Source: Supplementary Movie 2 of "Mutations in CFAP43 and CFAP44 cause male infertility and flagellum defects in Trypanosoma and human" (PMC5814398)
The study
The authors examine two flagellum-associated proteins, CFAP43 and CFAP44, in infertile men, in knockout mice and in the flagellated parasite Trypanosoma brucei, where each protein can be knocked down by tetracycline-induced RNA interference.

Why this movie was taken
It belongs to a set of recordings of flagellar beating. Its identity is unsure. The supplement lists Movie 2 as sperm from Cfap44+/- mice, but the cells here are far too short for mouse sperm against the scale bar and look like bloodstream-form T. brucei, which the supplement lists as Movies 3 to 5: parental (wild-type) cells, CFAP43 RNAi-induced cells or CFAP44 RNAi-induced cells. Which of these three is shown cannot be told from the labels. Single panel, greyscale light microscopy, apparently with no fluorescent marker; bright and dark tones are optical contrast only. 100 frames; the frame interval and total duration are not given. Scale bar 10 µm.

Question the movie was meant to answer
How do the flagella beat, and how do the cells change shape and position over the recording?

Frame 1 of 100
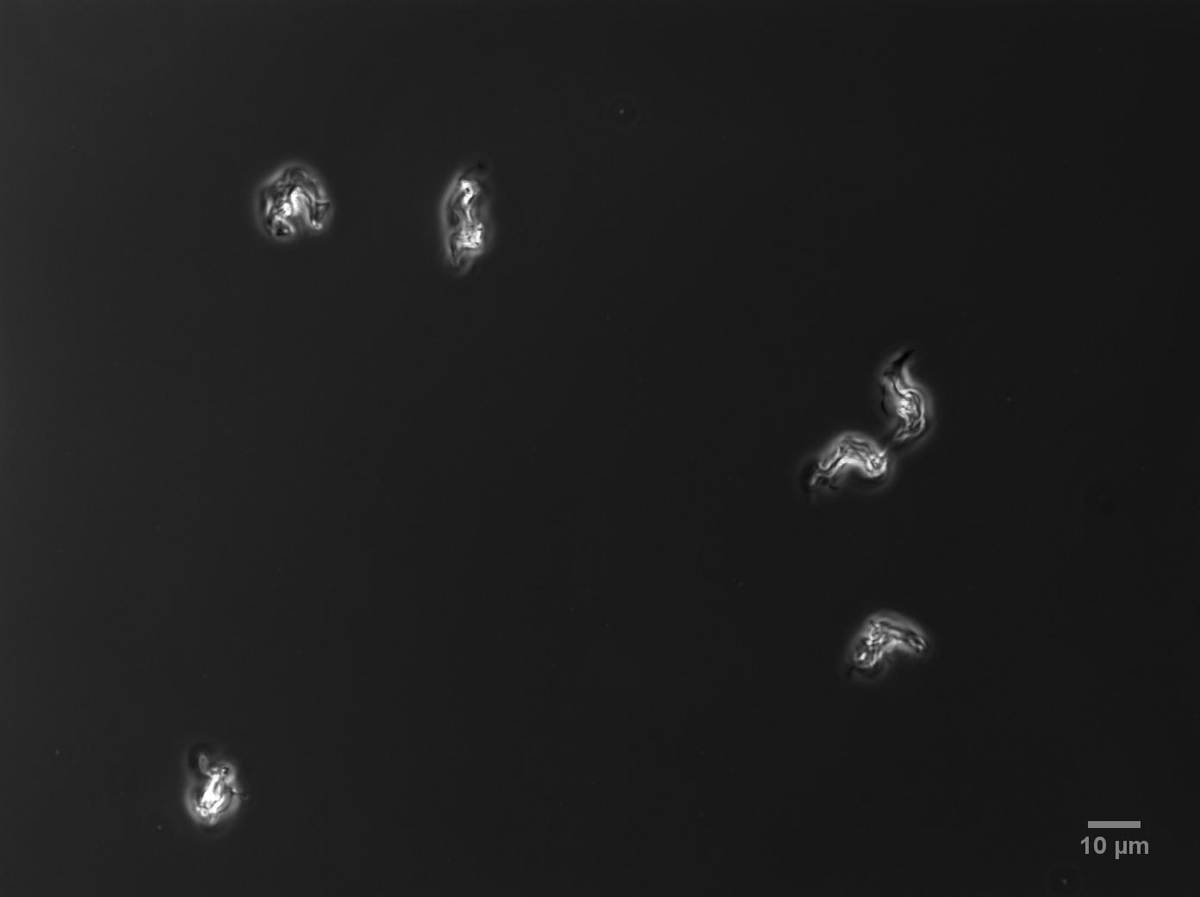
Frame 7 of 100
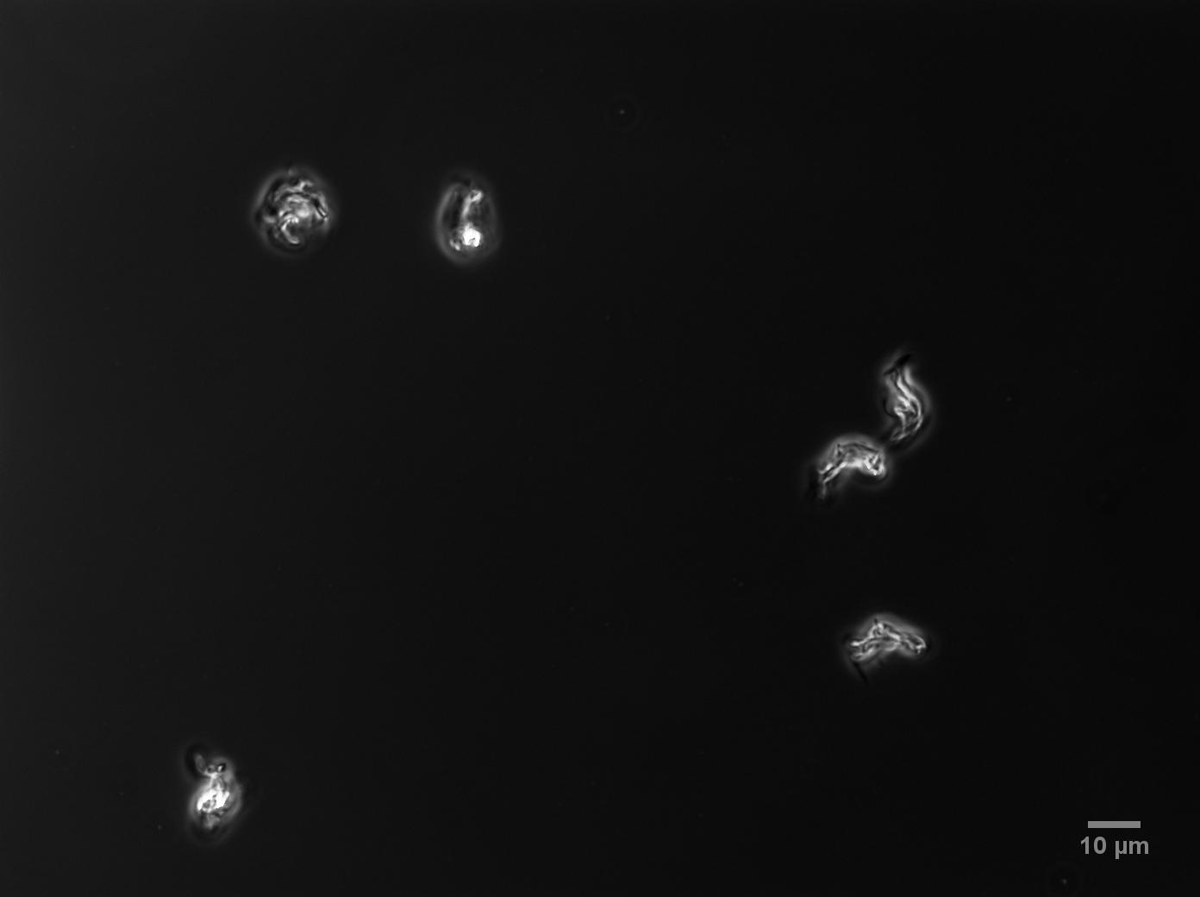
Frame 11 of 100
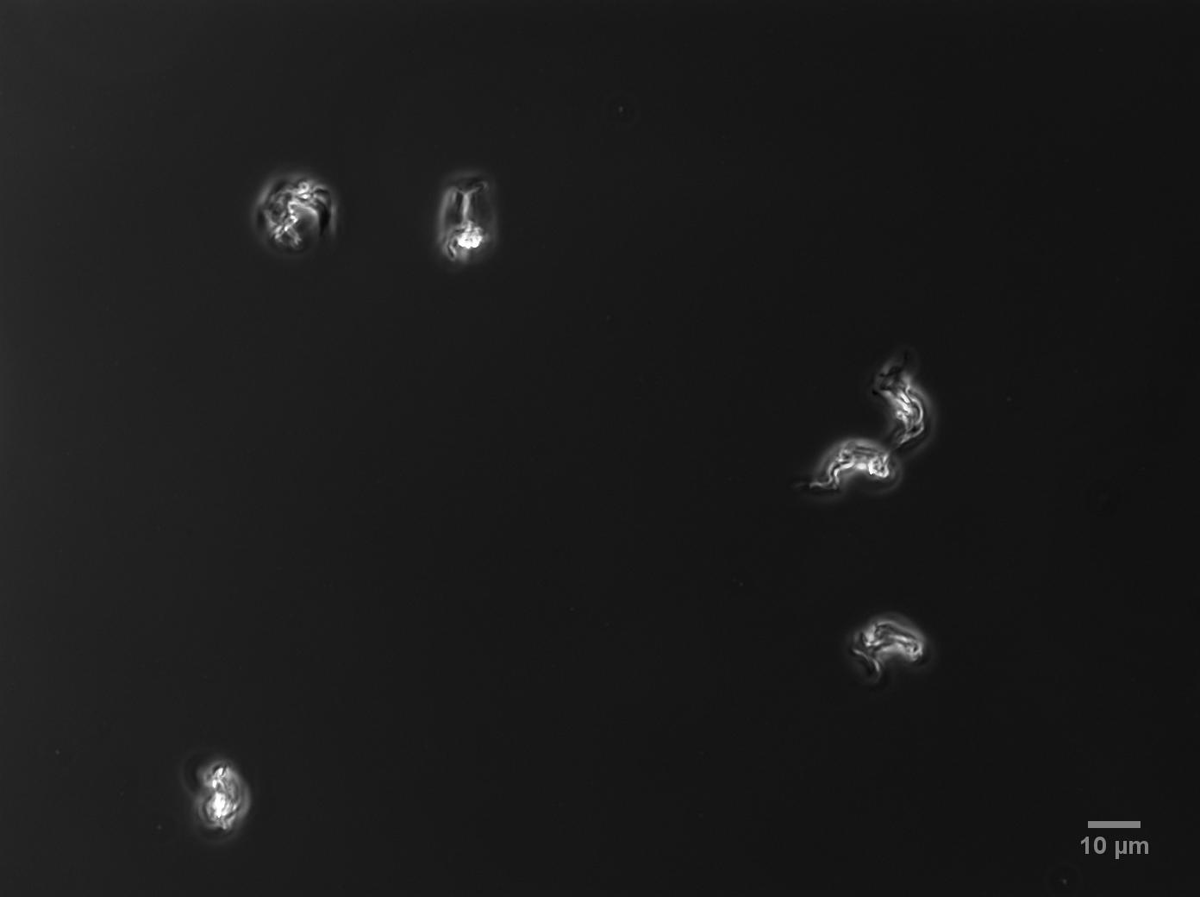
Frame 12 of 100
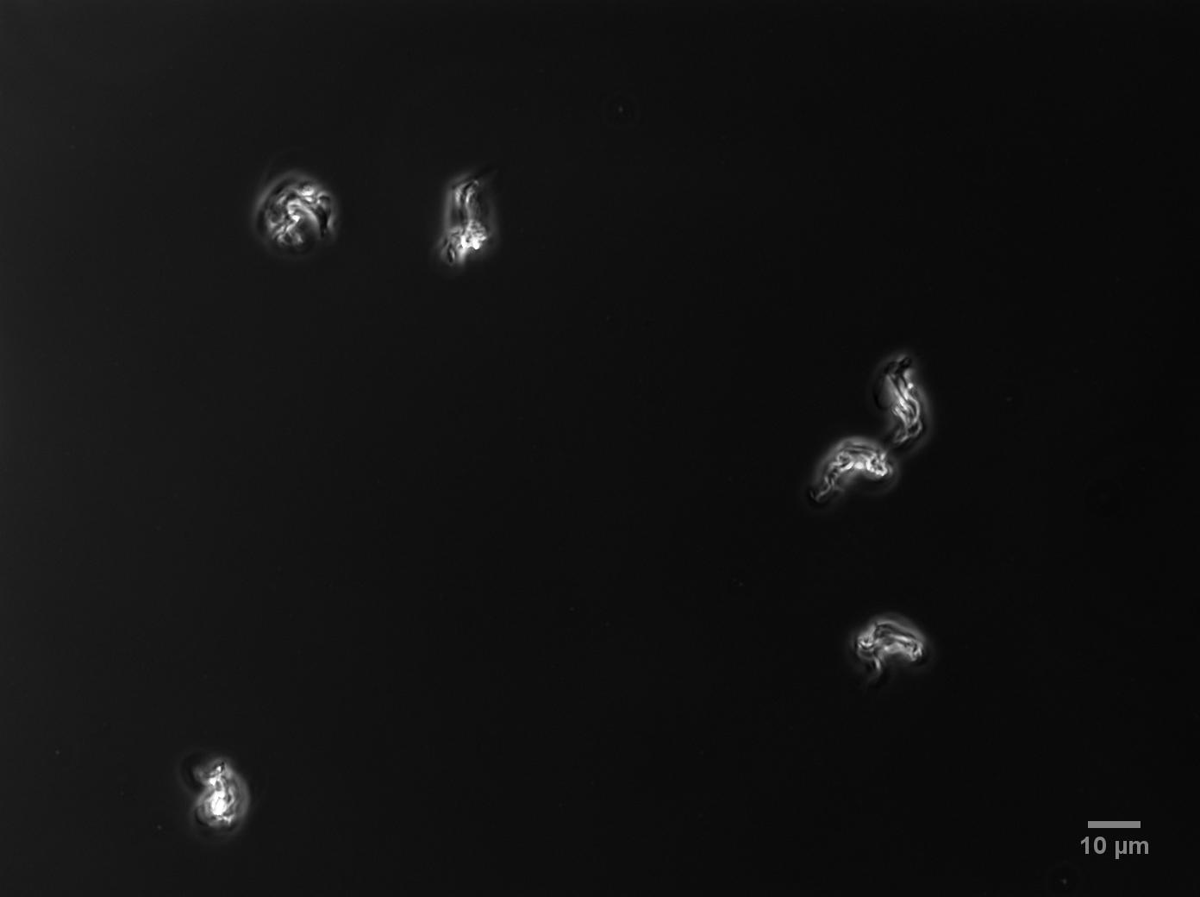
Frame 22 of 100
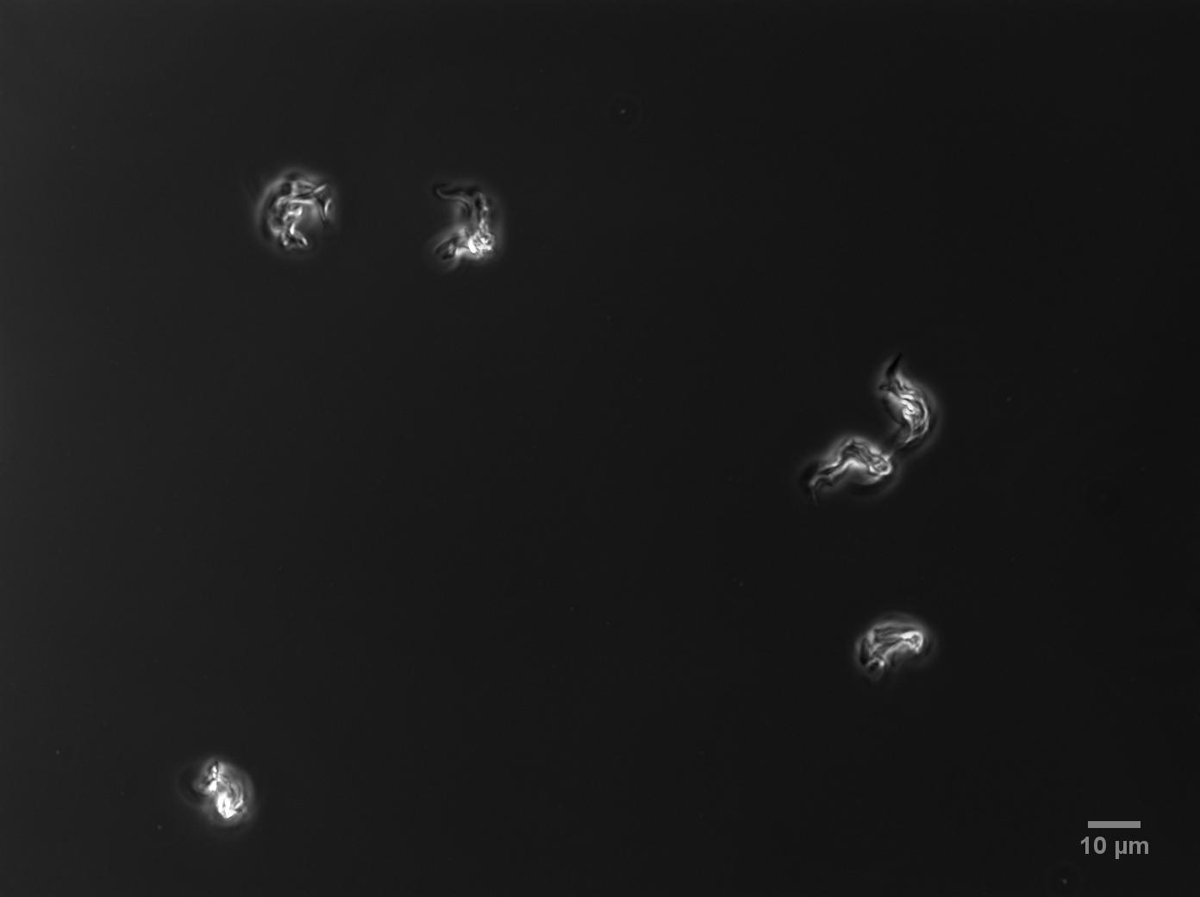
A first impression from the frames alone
The elongated cell's opposite C shapes may be one curved body slowly rolling once about its long axis. Seen: the cell is a narrow oval with a bright knob at its lower end in about frames 3-11, a C open to one side in about 20-50, nearly straight at 54-63, a C open to the other side in about 66-91, and again a narrow oval with a bright lower knob at 94-100, closely resembling frames 3-7. The notes read these as slow bends on which quick tip bends ride. Inference: a fairly persistent curved body rolling through about one turn gives this order (edge-on, one face, edge-on, other face, edge-on), and a limb pointing along the optical axis would give the bright knob. Active trypanosomes are known to rotate as they swim; rolling without travel would mean that rotation and translation have become uncoupled. The posture would then be stiffer than the notes claim, and the apparent slow reversal would not be dynein switching. The thin end clearly also flicks within a few frames, so active bending exists on top.

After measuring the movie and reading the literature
One curved trypanosome may roll in place
One of 12 trypanosomes measured seems to bend slowly first one way and then the other, and this is more likely a persistently curved cell turning over about once than a slow reversal of bending, although a test that followed its internal texture did not prove that the body itself turned.

The claim needs five tests: a smooth bend cycle, return to the start, out-of-plane passage, absence in other cells, and rotation of a mark on the body. The last is the one that would prove rolling, and it was inconclusive. Internal texture showed no significant drift across the outline, although the same measurement recovered a synthetic drift. Near and far faces of a translucent cell can cancel, so this does not refute rolling, but material rotation remains unproven.

What is seen is one cell of 12 measured in three trypanosome movies. Its signed bend goes from zero to -20 px, through zero at frame 53, to +22 px and back toward zero; a 95-frame sinusoid explains 90%. Only one cycle was recorded, and another cell fits a slow sinusoid equally well without returning, so the fit alone says little. The return is more telling: the end resembles the start more than the middle does by 0.080, the largest gain of the 12.

The lower limb is sharp and dark when the C is open and changes contrast or blurs when the cell looks straight. That argues against bending confined to the image plane. Limb contrast follows bend magnitude (r = -0.85), though only r = -0.55 against directly measured lateral offset.

Other evidence weakened on checking. Opposite C outlines matched better mirrored (0.876 against 0.744) with rotation restricted to 20 degrees, but nearly equally (0.879 against 0.866) when rotation was free. The cell is also shorter edge-on than when straight, so an untilted rigid roll fails; a tilted axis is needed.

The best reading is therefore a curved body rolling about once with a tilted axis, at about 0.65. A three-dimensional sweep of the bend without body rotation is the main rival. The cell moves only about 3.8 um. Cause, handedness and time scale are untested.

The paper reports abnormal beating and multiflagellate cells; Supplementary Fig. 13 shows curved, four-flagella fixed cells, but no rolling is described in the text and figures read. File contents suggest that this movie is a knockdown.

Rolling is ordinary for trypanosomes (PMC3499580), and slowed rotation is a scored knockdown phenotype (PMC4640498). What is left as new is one apparent roll with little travel, a possible contrast with trapped cells said not to roll (PMC9536576). The practical point is that an apparent slow bend reversal in this cell should not be read as dynein switching.

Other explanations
(a) Gyration of the bend direction in three dimensions without rotation of the body material, 0.22. Predicts the same outline, focus and return; the null texture drift is compatible with it. Not excluded.
(b) Slow active bend reversal in or near the image plane, 0.10. For: active bending is clear at the tip, and mirror matching does not exclude it. Against: contrast changes and defocus of the limb near zero bend, and return through a foreshortened view.
(c) Whole-cell tumbling about more than one axis, 0.02. Against: the long axis stays near vertical in the image in most frames.
(d) Stage, focus or splice artefact, 0.01. No repeated frames; neighbours change focus independently.
Passive turning by flow or contact would be a cause of the roll, not an alternative to it, and is untested.

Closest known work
Nearest: PMC4640498 (opened, passages). IC138 knockdown cells scored as slow or abnormal included 'slowed rotation or pulsating body movements'. Same: slow rotation in a knockdown. Differs: gene, and a category rather than a followed cell.
PMC3499580 (opened, passages): wild-type bloodstream cells roll at 2.8 Hz, about 8 beats per turn, read from matched 2D views and tomography. Differs: travelling, one flagellum, proven rotation.
PMC9536576 (opened, passages): says trapped cells with no net propulsion do not rotate about the long axis. A possible contrast.
PMC5308837 and PMC12136433, opened in passages: chiral shape and flagellar actuation set rotation.
PMC1579245 and PMC2048497, opened in passages: multiflagellate trypanin knockdown; Hydin knockdown with central-pair defects; no rolling in the passages read.
Left as new: at most one followed example of an apparent roll with little travel in a presumed CFAP43/44 knockdown cell.

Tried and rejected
Bright-knob area as depth signal: no clean loop, R2 0.63, period 119. Kymographs: no feature followed through a turn. Mirror matching as proof of roll: rejected after free rotation reduced the advantage to 0.013. Sinusoid fit as proof: rejected because cell 3tl fits equally well. Texture drift: null, positive control passed. Neighbours as partial turns: earlier reading weakened; only the lower-right cell changes bend sign in a sustained way, without a cycle. Beat frequency: not recoverable (residual bend lag-1 autocorrelation 0.11, no frame interval). Handedness and full 3D model fitting: not done, because defocus sign is uncalibrated and the limbs bend.

